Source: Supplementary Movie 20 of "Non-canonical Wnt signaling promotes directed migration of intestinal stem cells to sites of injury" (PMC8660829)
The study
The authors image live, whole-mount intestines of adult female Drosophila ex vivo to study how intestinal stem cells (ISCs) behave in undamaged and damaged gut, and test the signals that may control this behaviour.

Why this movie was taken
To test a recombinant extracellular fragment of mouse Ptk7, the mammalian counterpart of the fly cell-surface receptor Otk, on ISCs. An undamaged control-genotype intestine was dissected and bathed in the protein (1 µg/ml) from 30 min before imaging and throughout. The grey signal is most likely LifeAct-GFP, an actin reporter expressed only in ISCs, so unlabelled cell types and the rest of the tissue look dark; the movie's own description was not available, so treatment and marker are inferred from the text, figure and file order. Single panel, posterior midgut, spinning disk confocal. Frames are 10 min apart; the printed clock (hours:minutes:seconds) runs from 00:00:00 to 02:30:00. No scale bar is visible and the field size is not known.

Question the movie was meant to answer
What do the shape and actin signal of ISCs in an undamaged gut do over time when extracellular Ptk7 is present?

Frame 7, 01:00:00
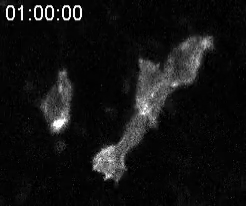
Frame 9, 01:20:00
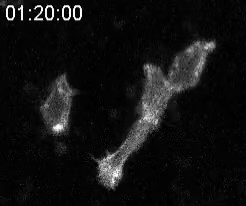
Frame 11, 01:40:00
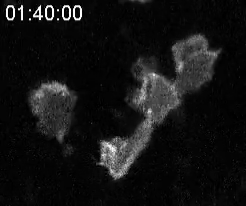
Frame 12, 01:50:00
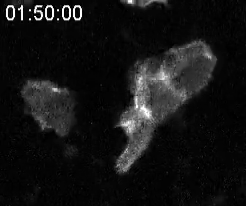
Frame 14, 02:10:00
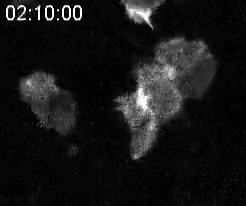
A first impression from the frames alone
Separate stem cells speed up in the same 20 to 30 minutes after different early behaviour. Seen: the narrow cell protrudes from about 20 to 30 min, while the solitary, middle and farthest cells change little until about 80 min. Between 90 and 110 min every cell in view changes outline strongly: the solitary cell spreads and moves its actin, the narrow cell recoils, the middle cell ruffles and the farthest grows a lobe. The solitary cell does not touch the group, so a signal through direct contact between labelled cells cannot explain its part. Inference: candidates are a slow shared response to Ptk7, a mechanical change in enterocytes or visceral muscle, a stress signal from the tissue, or decline of the explant. With 10 min sampling, a spreading wave cannot be told from true synchrony.

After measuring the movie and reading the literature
Separate gut stem cells quicken together under Ptk7
In one fly gut bathed in a Ptk7 fragment, all four measurable stem cells, one of them isolated, had a burst of strong shape change within the same 30 minutes, although they started at different times and a single field cannot show whether this was coordinated or chance.

The decisive tests cannot be run here: onset per cell across guts, inactive protein, and varied delay between dissection and addition. What follows is one field of four measurable cells.

LifeAct-GFP in ISCs, 1 µg/ml Ptk7 and 30 min pre-treatment are confirmed. All four cells have a strong burst within 80-110 min. The clearest is the solitary cell: 5-14% outline change per step for 80 min, then 40%, 43% and 29%. It spreads from 39 to 56 µm2 at about constant summed signal. The narrow cell recoils over 90-110 min.

The first reader's contrast is too sharp. Starts are staggered: narrow 20-30 min, farthest 50-60, solitary about 80, middle about 90. Nor is the shared burst each cell's largest. In the registered measure, the middle and farthest cells have larger late steps. When the hand-drawn borders are moved, both favour 90-110 min in 44 of 60 draws, and all three grouped cells do so in 35 of 60. The border-free comparison of solitary cell and group gives r = 0.77, with 0.74 one frame away.

Background shift is small, but its match on the left falls to 0.61 while the right stays at 0.89, so a local depth change may contribute.

Of five other movies, none shows this step. The single mock movie has no late rise; the Otk-RNAi + Ptk7 movie changes little, though two of its four regions rise slightly late. Infected gut is active without synchrony. No second control-genotype Ptk7 movie exists among those listed.

The simplest reading is a shared bath stimulus acting through each cell's own Otk/Dsh pathway with a variable lag. The link to Ptk7 rests on the paper's plot; the lag and autonomy are inferred. Chance overlap remains a serious rival. A tissue trigger is also open: cells overexpressing Otk or Dsh without added protein start compact and protrude later, but Movie 17 gives only two regions and p = 0.07.

The paper reports the response, not its timing. Fig. 4A shows this field with one arrowed cell at 1:00 and four at 1:40. Supplementary Fig. 6 holds only Mmp1 data. The text says 'within an hour'; here the joint burst is at 110-140 min after addition. The nearest other papers opened describe calcium waves that bypass progenitors and damage-induced motility. What is left as new is a modest timing observation in four cells.

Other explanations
1. Chance overlap of separately timed bouts (about 23%). For: 4 cells, staggered starts, later bursts of similar size in middle and farthest cells, one field. Against: solitary-group r = 0.77; not seen in the infected gut.
2. A tissue or mounting-related trigger acting on Otk-active cells: enterocyte or muscle mechanics, stress, calcium (about 22%). For: left background match falls at the same steps (0.61, 0.66); later protrusion in Otk and Dsh overexpression after a compact start. Against: no background shift above 1 px at 90-100 min; cells gain area in differing directions over 80-110 min. No muscle, enterocyte or calcium channel: untested.
3. Culture decline alone (about 5%). Against: one mock movie shows no late rise (2 cells) and Movie 18 mostly quietens. For: small late rise in 2 of 4 Otk-RNAi regions.
4. Focus, drift or display artefact as the whole cause (about 5%). Against: filopodia and lobes visible, solitary signal about conserved. A contribution from depth change on the left is possible.
5. Contact between labelled cells: cannot explain the solitary cell unless through processes too thin to see.

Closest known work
Nearest: PMC8660829 (source, opened). Same field and response; what is left as new is only the per-cell timing: staggered starts, a shared burst at 110-140 min after addition against the stated 'within an hour'. PMC9450890 (opened, keyword passages): calcium waves in enterocytes of ex vivo fly gut, not consistent in the posterior gut and not passing through progenitors; no shape or Ptk7 data. PMC9578704 (opened, keyword passages): progenitors highly motile after damage, quiescent if undamaged; no synchronous shape step in passages read. PMC6874589 (opened, keyword passages): midgut ISC protrusions, no shared timing. PMC10930971 and PMC4091708 (abstract openings only): Otk as Wnt co-receptor.

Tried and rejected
Claim that every cell peaks at 90-110 min: withdrawn; it fails for middle and farthest in the registered measure and holds for all three grouped cells in 35/60 border draws. Drift or large stretch as cause: not supported; an earlier unbounded background fit ran to its search limit and was replaced. Shared protrusion direction: 135, 117, 91, 101 degrees at 90-100 min but 151, 68, 105, -23 over 80-110, so not claimed. Solitary brightening: rejected, it spreads. Threshold 40 breaks up the thin late solitary cell, so its late values are unreliable. Movie 17 synchrony is p = 0.07.

